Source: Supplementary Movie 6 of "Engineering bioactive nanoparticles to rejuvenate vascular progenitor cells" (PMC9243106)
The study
The authors attach drug-loaded liposomal nanoparticles, about 150 nm wide, to the surface of human endothelial colony-forming cells (ECFCs) from umbilical cord blood. The drug is SB-431542, a TGF-β receptor (ALK5) inhibitor. They compare cells from normal pregnancies with cells from pregnancies with gestational diabetes (GDM), carrying either drug (SB-NP) or vehicle (Vh-NP) particles.

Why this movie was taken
It is one of four matching movies of a 2D vasculogenesis assay on Matrigel. This one shows normal ECFCs carrying SB-NPs; the others show normal cells with Vh-NPs and GDM cells with each particle type. Single panel: brightfield (grey) with an orange-red overlay. The movie legend does not define the colour; the paper labels its nanoparticles with the red lipid dye Dil, so it is probably that. The printed clock runs from 0:00 to 10:00, read as hours:minutes after plating. Scale bar 1000 µm.

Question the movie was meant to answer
How do the shape, position and arrangement of normal ECFCs carrying drug-loaded particles change over time on Matrigel?

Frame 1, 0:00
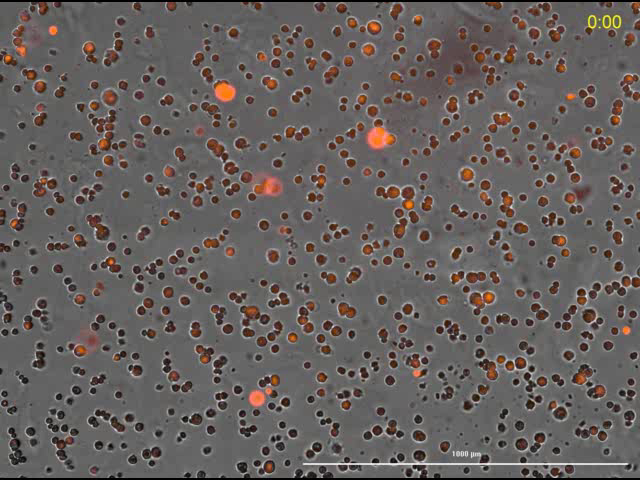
Endothelial colony-forming cells are blood-borne endothelial progenitors that can assemble vessel-like networks from dispersed cells. On Matrigel, a laminin- and collagen IV-rich basement-membrane gel, endothelial cells normally grip the matrix through integrins, spread, pull on the gel and on each other, and join through VE-cadherin junctions into cords that enclose open meshes. TGF-β signalling through ALK5 tends to restrain endothelial migration and proliferation and can favour a mesenchymal shift, depending on dose and context. SB-431542 carried on each cell's own surface should therefore dampen that signal locally; this movie alone, without its vehicle partner, cannot isolate the drug's effect.

At plating, the normal ECFCs are still in their suspension state: nearly all are round with smooth, refractile edges, and none shows a clear protrusion. They lie scattered as singles, pairs and short clusters, probably from settling or incomplete dissociation, since no cords exist yet. Most carry the overlay signal, presumably the Dil particle label, but its strength varies between cells and is weaker toward one edge of the field, which could reflect unequal loading or uneven illumination. The few much larger, intense bodies are probably particle aggregates or heavily labelled clumps, some out of focus. The signal reports particles, not drug release or ALK5 inhibition.

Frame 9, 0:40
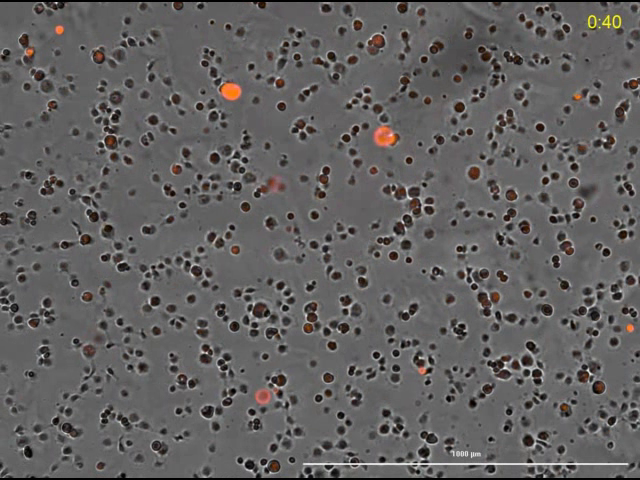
The ECFCs are leaving their suspension state and gripping the gel. By 0:40 many have lost their smooth, refractile outline and become greyer and angular, and some have short pointed processes toward neighbours. This fits integrin engagement with laminin and collagen IV, followed by actin-driven protrusion. The change is uneven: at 0:20 most cells were still round, and many remain so at 0:40, perhaps because they attached later or are less viable. Most cells stay near where they landed, but some now touch in small rosettes and short, broken chains. These may seed cords, though no continuous cord or closed mesh exists yet.

The particle signal drops to about a third by 0:20 and keeps falling, while the large bodies stay bright. Cells that are still round lose it too, so flattening cannot explain the first drop. Background haze fades as well, and cells carrying vehicle particles dim over the same 40 minutes, so bleaching, exposure or early dye loss is likelier than an effect of the drug. The drop cannot be read as drug release.

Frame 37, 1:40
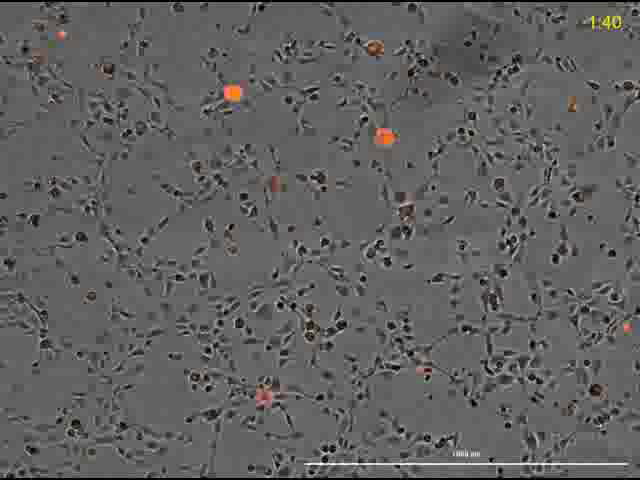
The ECFCs have switched from gripping the gel to polarising and linking up, and the first outline of a network appears. Spindle-shaped cells with long processes are already common at 1:00 and predominate by 1:20, when many line up end to end in thin, branching chains around cell-poor spaces. By 1:40 these spaces look clearer, but many chains still have gaps, so this is an incomplete mesh; compression blocks in this frame hide whether individual cells truly touch.

Actin-driven protrusion and actomyosin pulling probably work together here: traction would strain the Matrigel into tracks between cells, which neighbours then follow. On fibrous gels, endothelial cells bundle matrix between neighbours in the first four hours as contacts form (PMC6327038). VE-cadherin junctions may stabilise the contacts, though neither tracks nor junctions are visible.

Most cells that were round at 0:40 have now spread, so delayed attachment explains most of them better than poor viability; the dozens still round at 1:20 could be either. The particle signal is almost gone from spread cells and persists on only a minority of the rounded ones. Spreading may thin what remains, but since round cells lost most of theirs before spreading, it is not the main cause.

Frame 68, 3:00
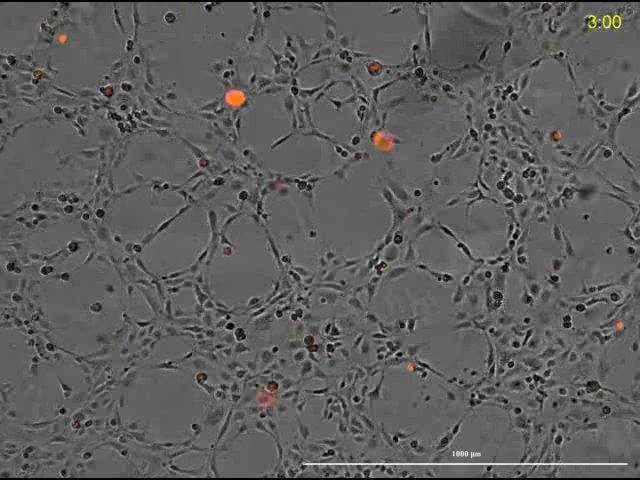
The ECFCs have closed much of the broken mesh into a network of cords around open spaces. At 2:00 the chains still have gaps. By 2:20 neighbours bridge many of them, and by 2:40-3:00 elongated cells lie end to end around rounded meshes roughly 150-400 µm wide. Many meshes occupy spaces that were already cell-poor at 1:20-1:40, so at this stage the layout was set early and then refined. Three hours is too short for division to explain this, so migration and elongation must dominate. Smooth, curved borders suggest cords under shared tension, probably from actomyosin pulling through cell junctions and gel.

Closure is uneven: some cords are one cell wide, junctions form broad multicellular patches, and one cord end beside the large central space still fans protrusions into a gap.

Dozens of round cells remain, on cords and inside meshes, so some may be poorly viable. Label is barely detectable on spread cells, so their drug dose cannot be judged.

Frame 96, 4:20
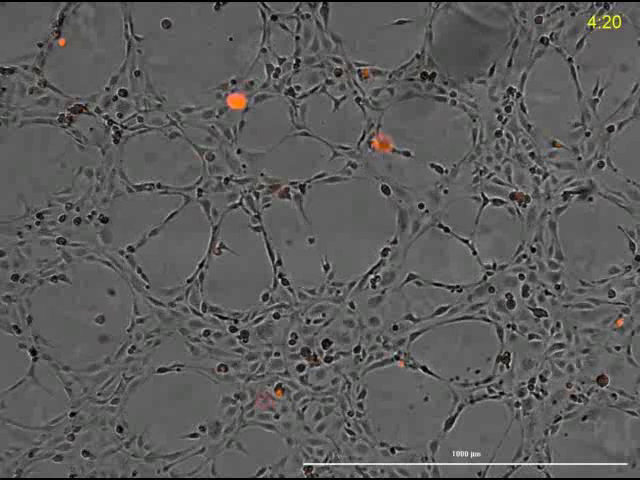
The ECFC network is now remodelling more than it is adding links, and some of its cells appear to divide in place. Between 3:00 and 4:20 the cords beside the large central space become thinner, darker and straighter, probably under shared actomyosin tension. Above it, a cord whose end still hung free at 4:00 reaches the far wall by 4:20 as a long thread, roofing an oval mesh.

Just right of the central space, a one-cell-wide cord opens twice. At 3:20 one of its cells is round, and by 3:40 a two-lobed body closes the gap. At 4:00 another spindle has become a compact oval and the cord is open; by 4:20 two bodies lie end to end there and it is whole. Rounding followed within 20 minutes by a pair is what mitosis would produce, so these gaps are probably pauses for division rather than failed adhesion, though no DNA label confirms it. The fan of protrusions beside the central space also draws in to an oval cell held by thin threads, probably retraction fibres, leaving the gap above it open.

A labelled round cell in a neighbouring mesh lies against the cord by 4:00 but stays round; the spiky cell touching it is a separate, unlabelled neighbour. Broad patches and many round cells persist, so compaction is incomplete.

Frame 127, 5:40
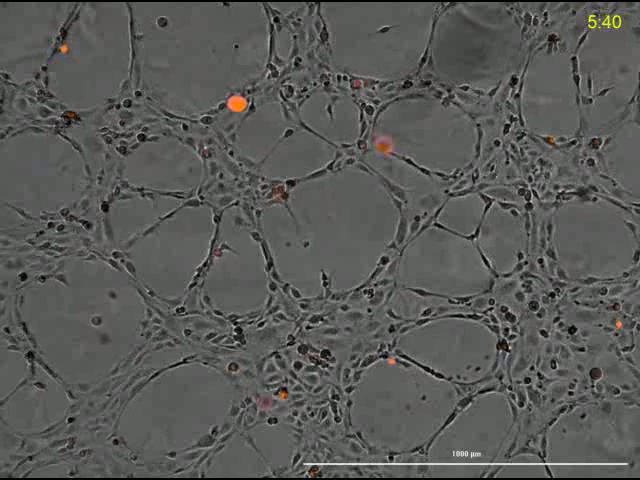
The ECFC network is now closing its last large gaps while tension reshapes it, and dividing cells take part in both closing and opening links. At the upper right of the central space, the oval cell becomes two bodies with a cleft between them by 4:40. By 5:00 the pair has drawn apart and lengthened along the gap, completing the rim. In other adherent cells, daughters re-spread along the retraction fibres their mother left (PMC7614879), which would return these to the line of the cord. The neighbouring mesh, beside the heavily labelled body, also closes by 5:00 as an isolated pair of cells joins the cord ends on either side.

To the right, thin cords sharpen by 5:00 into a straight-armed Y, as expected where pulls of similar strength balance. The adjoining broad patch partly resolves into parallel strands, so cells there are still aligning.

The arch above the central space opens by 5:40: the spindle in it rounds up and separates from the cord on one side, while keeping a long, thin tail to the far wall. A cell on the cord just left of the central space rounds at the same time without breaking it. Both resemble the rounding that preceded the earlier split, so entry into mitosis is the likelier cause, although local detachment is not excluded.

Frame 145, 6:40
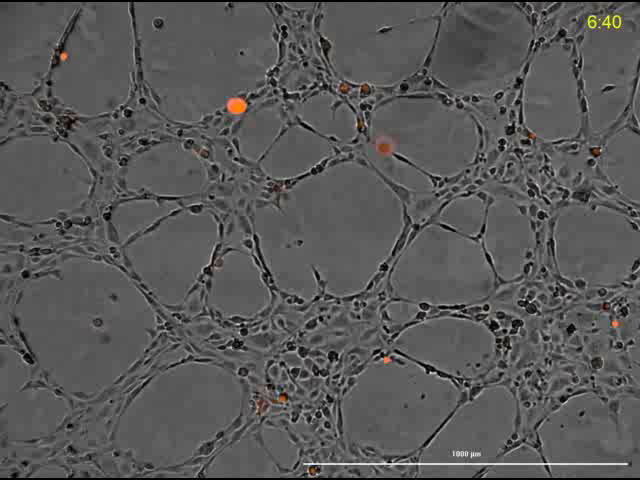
The ECFC network is mostly holding its layout now, while dividing cells restore its weaker links. The cell left rounded on a thin tail above the central space is a tight pair of bodies by 6:00. By 6:20 two smaller bodies lie in line with the tail and touch the remaining cord, and by 6:40 the link is taut from that cord to the far wall. The link was therefore open for about 40 minutes, probably for one division, with the tail marking the line along which the daughters re-spread. The round cell on the left-hand cord is also a pair by 6:00, and another on the upper rim of the central space by 6:40, so proliferation continues inside the tensed network.

Left of the central space, two converging cords partly merge. The unlabelled spiky cell between them stretches into an arch by 6:40, closing a smaller, rounder mesh below, while the labelled round cell stays against one cord. Contact-guided zippering under tension probably shortens the shared border. The straight-armed Y persists, suggesting its pulls remain balanced.

Beside the labelled cluster, long processes into the central space shorten by 6:40, perhaps because they found no partner. The cluster's signal falls steeply, while label on some other rounded cells looks crisper, as does the whole image, so neither uptake nor release can be inferred.

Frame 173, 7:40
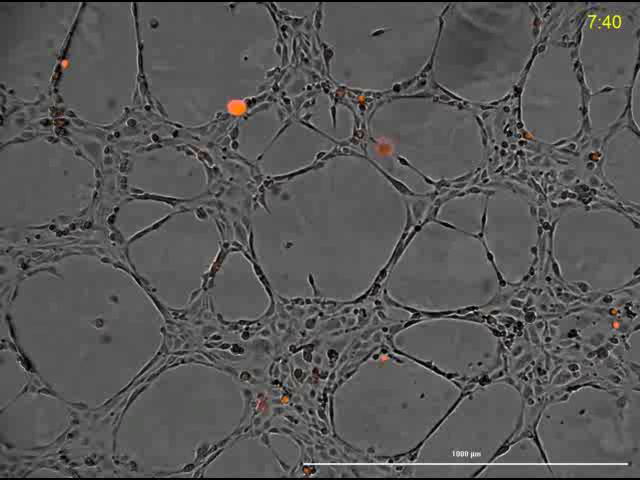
The ECFC network has settled into maturation: its cells keep nearly the same mesh layout while they consolidate the walls. Below and right of the central space, the paired strands between two meshes largely draw together by 7:20 into one darker cord, supporting contact-guided zippering. On the upper rim of the central space, the pair of round bodies separates by 7:00 into two cells that stay in the cord. Farther left, the short cord under a small oval mesh thickens as neighbouring cells align along it. Borders of the large lower meshes become rounder and the central space keeps widening, as expected if pulling compacts the surrounding patches.

The labelled round cell beside the partly merged cords narrows to a slender streak along one of them by 7:20-7:40, so a particle-bearing cell can fit into a cord late. A spiky, granular labelled cluster at the far left also draws into a compact column in line with the cord above, although its dark, granular look leaves its health uncertain. Beside the central space, the labelled cluster's signal is gone by 7:40, and out-of-focus bodies now lie next to the rim there. Labelled cells or debris probably lifted off the gel, while an unlabelled cell keeps a short process at the rim.

Exploration continues locally: a spindle from the upper rim still points into a small mesh without clearly bridging it.

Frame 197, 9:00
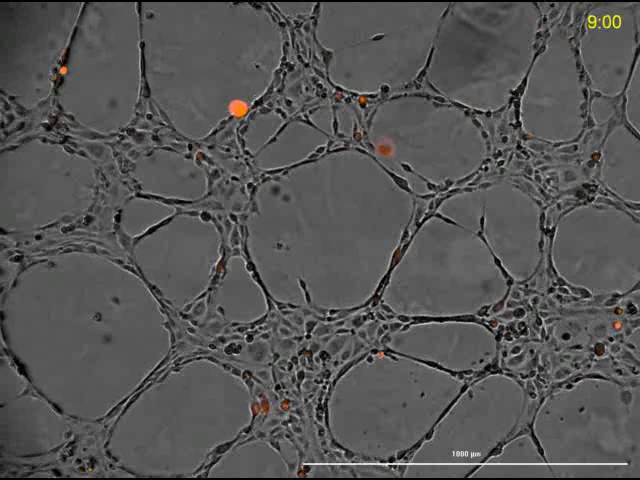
The ECFC network is still in maturation: its cells keep most meshes in place while pulling their walls straighter and shifting a few junctions. The paired-strand cord below and right of the central space becomes a straighter, darker bar, and the spikes on the left rim of that space are largely gone by 9:00. Probably actomyosin tension is aligning cells along shared cords as unpartnered protrusions retract. The central space goes on widening while the flat mesh below that bar narrows, so the walls are still moving.

Left of the central space, the diagonal cord already ran to a rounded cell on the opposite wall. By 8:20 a strand peels down from the cord above to meet its upper end, making a three-way junction, so junctions can still be redrawn. The upper-rim spindle now appears to reach the opposite cord. In the large upper mesh, an isolated spindle extends a long, thin process toward a wall cell, so searching continues late. In the Y to the right, the cell in the upper arm shifts down toward the hub, leaving the arm beyond it thinner.

The labelled spindle that stands out on the central space's right-hand cord from 8:40 could reflect focus or contrast, and does not show new particle uptake.

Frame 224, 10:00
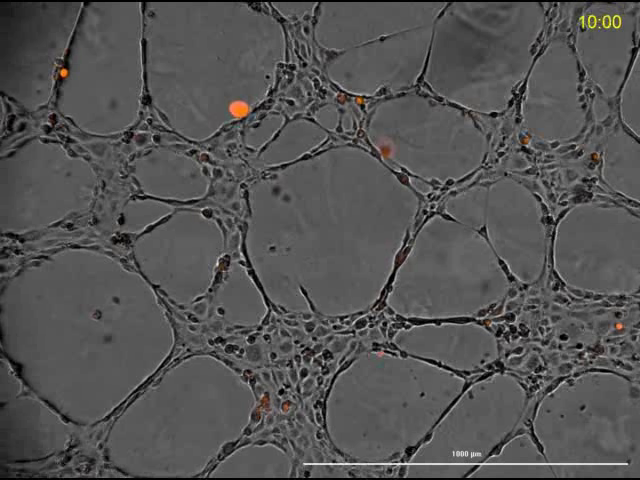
The ECFC network ends the movie still intact and under tension, with local repair and occasional division continuing as one junction cell deteriorates or contracts. The isolated spindle in the large upper mesh now spans it as a thin thread from wall to wall, so late searching can still produce a link. Links also weaken: in the Y, the cell of the upper arm has moved onto the hub by 9:40, leaving a faint thread, so that arm's pull is probably reduced. At the upper right of the central space, two neighbouring strands come into contact along part of their length, though a slit remains, and the double-stranded wall farther right narrows into one darker wall; both fit continued zippering under actomyosin tension.

On the upper rim of the central space, an oval cell becomes a tight pair at 9:20 and lengthens along the cord by 9:40, probably another division.

At the left foot of the diagonal cord, a cell darkens and bunches up by 9:20, then becomes a granular clump by 9:40. This could be blebbing and death or strong contraction, but the cord still reaches it. A spike on the lower rim of the central space remains unpartnered.

Over ten hours, particle-carrying normal ECFCs went from scattered round cells to a connected, remodelling network. That shows compatibility with assembly; any benefit of SB-431542 requires the vehicle comparison.

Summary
ECFCs build vessel-like networks by gripping Matrigel, extending processes and linking up; traction through gel and junctions probably then reshapes the cords. At 0:00 the cells are round, scattered and mostly label-bearing. Many become angular by 0:40, and spindle-shaped cells in broken chains outline cell-poor spaces by 1:40. Neighbours bridge many gaps by 3:00, too early for division to explain the assembly, so migration and elongation must dominate. From about 4:20, remodelling outweighs new linking: cords thin and straighten, and paired strands draw together. Cells also appear to divide inside the cords, from about 3:20 to 9:20: a cell rounds up, becomes a tight pair within about 20 minutes, and the pair re-spreads. Some links open during this; the arch above the central space is open at 5:40 and rejoined by 6:20. The layout is largely stable by 7:40, though the largest meshes keep growing, searching cells still make links by 10:00, and one arm of the Y thins to a thread. Particle signal falls sharply by 0:20, before cells flatten, and fades similarly with vehicle particles; bleaching, exposure and dye loss cannot be separated.

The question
Normal SB-NP ECFCs change from round, scattered cells (0:00) to spindles in incomplete chains (1:40), then to a connected network of cords, multicellular junction patches and rounded meshes (3:00 to 5:40). They gather from the future meshes into the walls, leaving few cells inside. From 7:40 to 10:00 they mostly keep this arrangement while walls straighten and some links change. The movie answers the descriptive question clearly at the population level, but only partly for individual cells, which are not tracked through early assembly. It does not show whether SB-431542 altered the outcome: drug release and ALK5 signalling are not reported, and the matching vehicle movie also forms a network in ten hours, so one field of each cannot show a drug effect.

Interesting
1. Large meshes grow after closure. From 5:40 to 10:00 the central space widens from roughly 420 to 510 µm, its area rising by about 60%, while the flatter mesh below and right of it narrows. Unequal cord tension could drive this coarsening. I am confident of the growth, less of the cause. Tests: segment all meshes, cut cords by laser and inhibit myosin II.

2. Cells divide without leaving the network, and a link can open while they do. At least five cells round up and become pairs between 3:40 and 6:40, on two one-cell-wide links and on the rims of meshes; daughters then lie in line with the cord. The tail kept by the arch cell may guide them back. The shape sequence is clear, but mitosis is inferred without a DNA label, and a similar sequence occurs with vehicle particles, so it is not evidence for the drug. Tests: image a histone reporter with actin, block mitosis, then cut tails.

3. Early cell-poor spaces predict the first meshes but not the last. Cells at 1:20 lie inside the 3:00 meshes only about 40% as often as chance would give, whereas the 10:00 meshes show almost no such bias. Seeding density or early gel strain may set the first layout, which mesh growth and tissue shifts then overwrite. I am moderately confident. Tests: pattern the seeding and track gel strain with embedded beads.

